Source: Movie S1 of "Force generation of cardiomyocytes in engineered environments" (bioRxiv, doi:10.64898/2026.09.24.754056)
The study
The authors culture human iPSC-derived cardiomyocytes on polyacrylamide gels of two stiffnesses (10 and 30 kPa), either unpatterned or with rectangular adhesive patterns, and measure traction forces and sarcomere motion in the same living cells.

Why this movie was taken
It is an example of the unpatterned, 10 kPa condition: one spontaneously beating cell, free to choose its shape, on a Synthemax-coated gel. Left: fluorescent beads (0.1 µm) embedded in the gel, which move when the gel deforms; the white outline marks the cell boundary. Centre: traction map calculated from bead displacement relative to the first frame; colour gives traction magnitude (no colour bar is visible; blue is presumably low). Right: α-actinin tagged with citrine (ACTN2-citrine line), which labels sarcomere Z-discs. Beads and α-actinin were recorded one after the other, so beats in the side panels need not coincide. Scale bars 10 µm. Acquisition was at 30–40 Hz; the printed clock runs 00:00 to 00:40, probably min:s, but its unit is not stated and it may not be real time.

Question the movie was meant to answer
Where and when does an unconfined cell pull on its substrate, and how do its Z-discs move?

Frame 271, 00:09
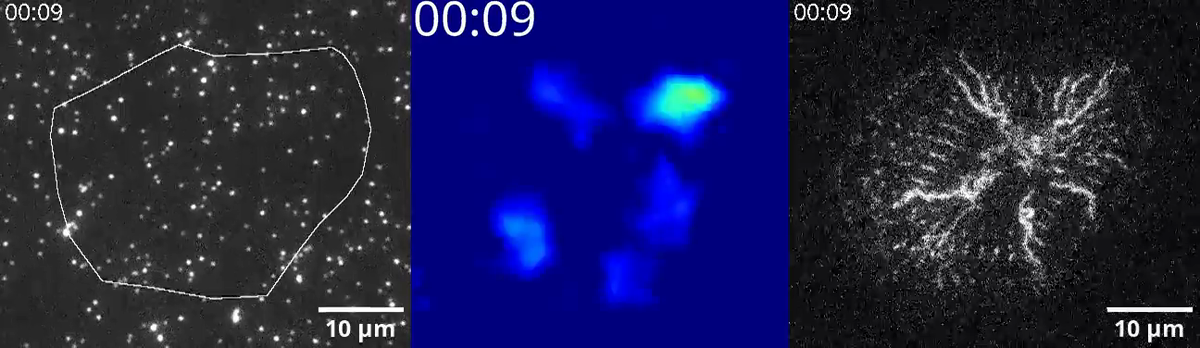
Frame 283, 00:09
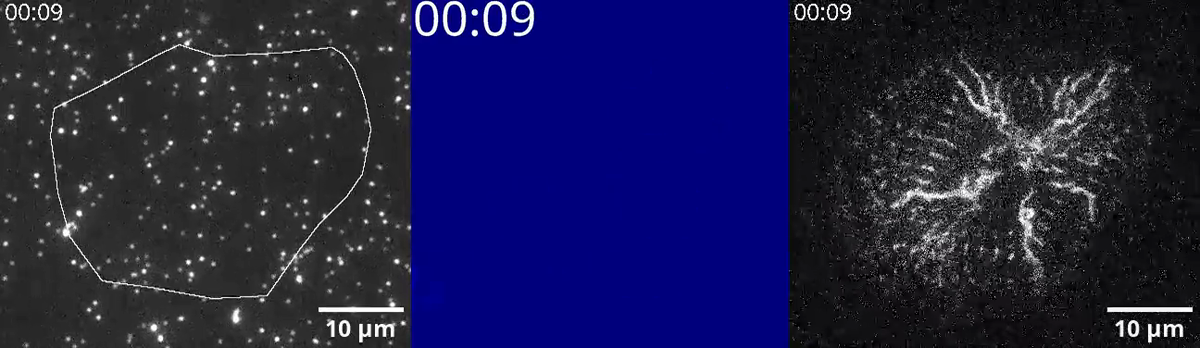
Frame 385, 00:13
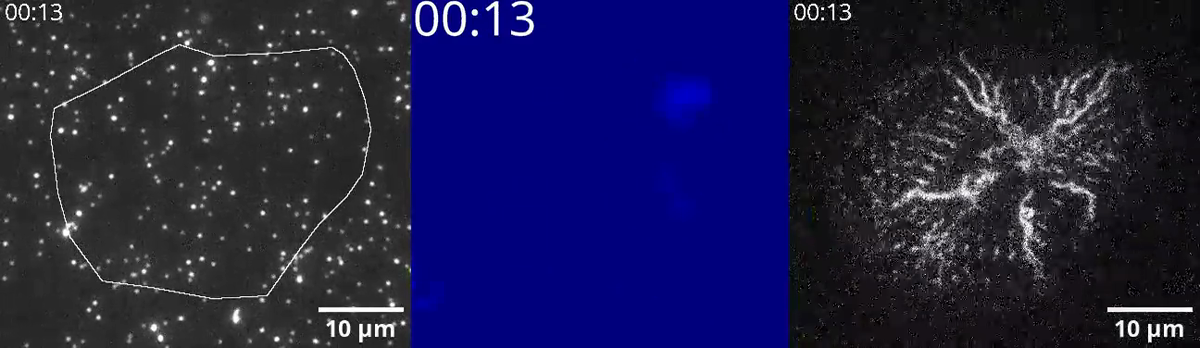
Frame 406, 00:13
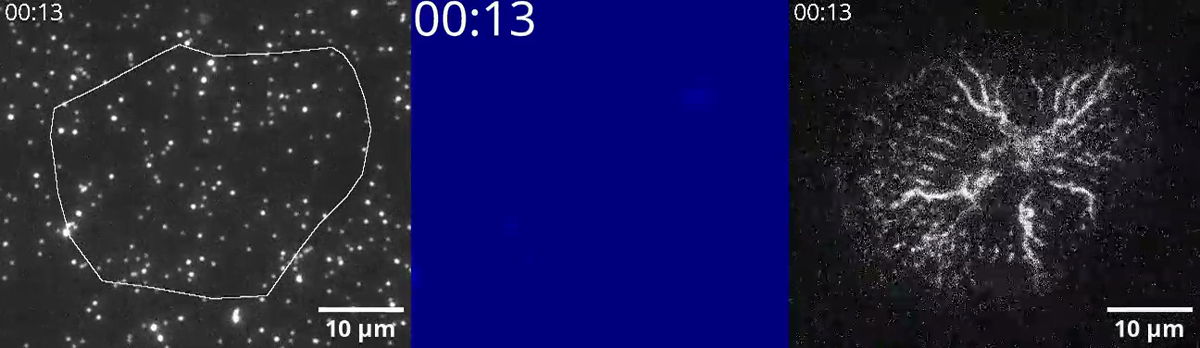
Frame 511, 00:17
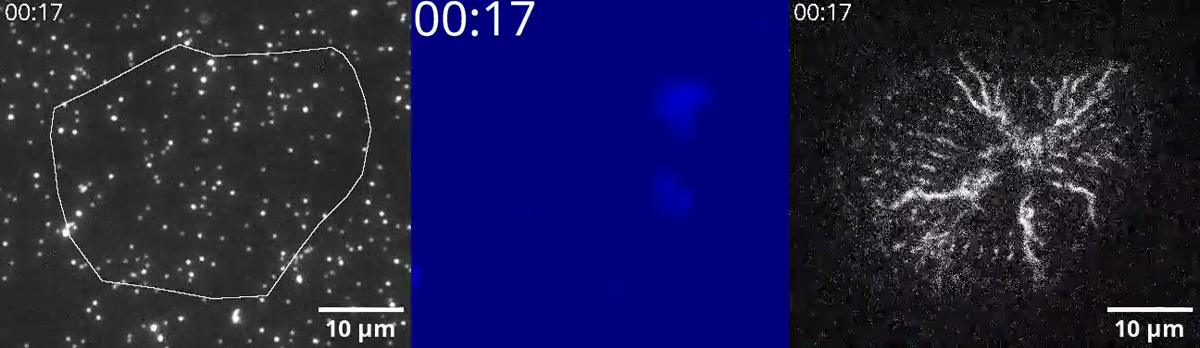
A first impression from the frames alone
Five traction sites appear to match five α-actinin arms one to one, as if the arms mark the corners of a contractile polygon. Seen: near-peak frames (271, 642, 777, 1105) show the same five main patches: upper left, upper right, right flank, bottom and lower left. The α-actinin star has five main arms at similar angles, and each patch lies roughly along an arm if the panels are aligned. Notes 2 and the summary reported an overlap but did not count the match or explain it. Established: a tensioned fibre that changes direction at an anchor exerts a net pull toward the inside of the bend. Inference: myofibrils running around the cell may bend or meet at the arms, so tension along the perimeter becomes inward point forces there. The arms would then be joined Z-discs or anchoring seams at polygon corners, and would not need to be radial contractile cables. This would explain both the discrete patches and their repeatability in a cell with no imposed pattern.

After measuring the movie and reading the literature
Ring-running muscle fibres grip gel at few spots
In the one free-form heart muscle cell filmed, the contractile fibres run around the cell rather than along its bright star arms (which are probably long joined Z-discs), and although the fibres move inward all around at each beat, the gel is dragged strongly at only about four spots, three on main arms and one on a thin side branch.

The test that would settle the idea cannot be run: actin and adhesions were not imaged and only one unpatterned cell was filmed. The claim that seams are polygon corners was tested through the turning of Z-line direction and is not beyond chance (rank 0.14). The strict one-to-one match also fails.

What remains is narrower. The bright star invites the reading that its arms are cables pulling on the gel. Averaged α-actinin frames show fans of short Z-lines between the arms, within 16° of radial in 8 of 8 windows. Myofibrils run across Z-lines, so here they run around the cell. Five of eight windows shorten 7-10% in that direction at each beat; three, near the lower-left, bottom-right and upper-right arms, do not. Arms change length by at most 5% and slide inward. The first reader was thus probably right that they are joined Z-discs, not radial contractile cables.

Bead motion, which avoids the differently scaled traction panel, repeats in all 8 beats. It shows four strong sites. Three lie on main arms; the fourth lies on a thin lower-left branch. The thick left arm and the bottom arm move the gel little. Even so, gel motion follows bright α-actinin better than chance within this cell: only 2 of 120 rotations score as high, in 8 of 8 beats, and the result survives removal of any one site, though it weakens without the upper right. Outline corners predict gel motion poorly once α-actinin is included, and two of five sharp corners are quiet.

The most telling contrast is between the two recordings, which cover different but regular beats. Z-discs move inward all around, with sector medians of 1.9-4.8 px. The gel follows at about 0.1 of that in the left fan and at 0.8 in the upper right; the 0.84 in the upper left rests on two beads. Traction patches therefore do not mark the only places where fibres move. Whether this is slip, height above the gel or unequal force is untested.

The source paper displays this cell in Fig 1d but describes only a broad traction distribution; its other main figures and Figs S2-S3 do not address the point. Fig S2 suggests this compact shape may not be typical. Registered Z-lines, vinculin and peak traction in the corners of patterned myocytes have been known since 2011. New here is one unpatterned cell with ring-running fibres, and the comparison of Z-disc with gel motion. The patterned cell in S2 has no arms and cannot test it.

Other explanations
1. Arms as radial contractile cables: about 5%. Against: 7 of 7 traced segments shorten by at most 5%, while two of three Z-line rows shorten 7-9% around the cell. A passive radial actin link is not excluded.
2. Traction simply follows outline corners: about 12%. For: 3 of 4 strong sites lie near corners. Against: 2 of 5 sharp corners are quiet (upper left edge 0.22 px, bottom right 0.41 px); the right-flank site is on a nearly straight edge; head to head over beads, standardised weight for α-actinin is 0.54 and for corner proximity 0.13 (simple r 0.61 and -0.13). Beads are not independent and corners were chosen by eye.
3. Sampling or map artefact: about 10% for the whole pattern. Upper left rests on few beads (2 in sector 100-120°); but 12 quiet beads at 140-160° and 12-13 loud ones at 20-60° show a true contrast, and dropping upper left leaves the match unchanged. The bottom patch alone may be weak traction or artefact.
4. Height or unequal force between arms rather than slip: not separable with one focal plane; about as likely as true slip.

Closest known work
Nearest, opened: PMC3044763. In patterned square and triangular rat myocytes, Z-lines register in the internal angles of corners, vinculin gathers at corners, and systolic traction peaks there. Same: registered Z-line seams at traction sites. Left as new: a cell with no imposed shape, circumferential fibres, and Z-disc motion compared with gel motion in the same cell. That paper also shows circular myocytes with traction on one irreproducible axis.
Opened: PMC6307863: human cardiomyocyte sarcomeres arise from arc-like fibres parallel to the edge on the dorsal surface, which fits circumferential fibres and weak gel following; no traction in the passages read. PMC12900557: circular against rectangular iPSC cardiomyocytes, α-actinin tension; PMC9663467: costameres and traction on gels; PMC13574337: sarcomere motion on patterned gels. In none did the passages read report this match; they were read by keyword, not in full.
Not opened: PMC4352062 (abstract), traction modelled from actin bundles.

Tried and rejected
Strict five-to-five pairing: fails (3 of 5 arms plus a branch). Polygon turning test: not beyond chance (0.14, 0.056). Affine registration of the traction panel: poor (0.64), replaced by bead motion. My own FTTC (peak 1548 Pa, edge artefact, no clear bottom patch) is not used for amplitudes. Drift or one odd beat: excluded (beat correlation at least 0.97; 8 of 8 beats match). Dependence on one site: excluded by dropping each in turn. Corner rival: tested, weaker than α-actinin. Tests needed but impossible here: more unpatterned cells, vinculin, actin and myomesin stains, focal series, laser cuts.

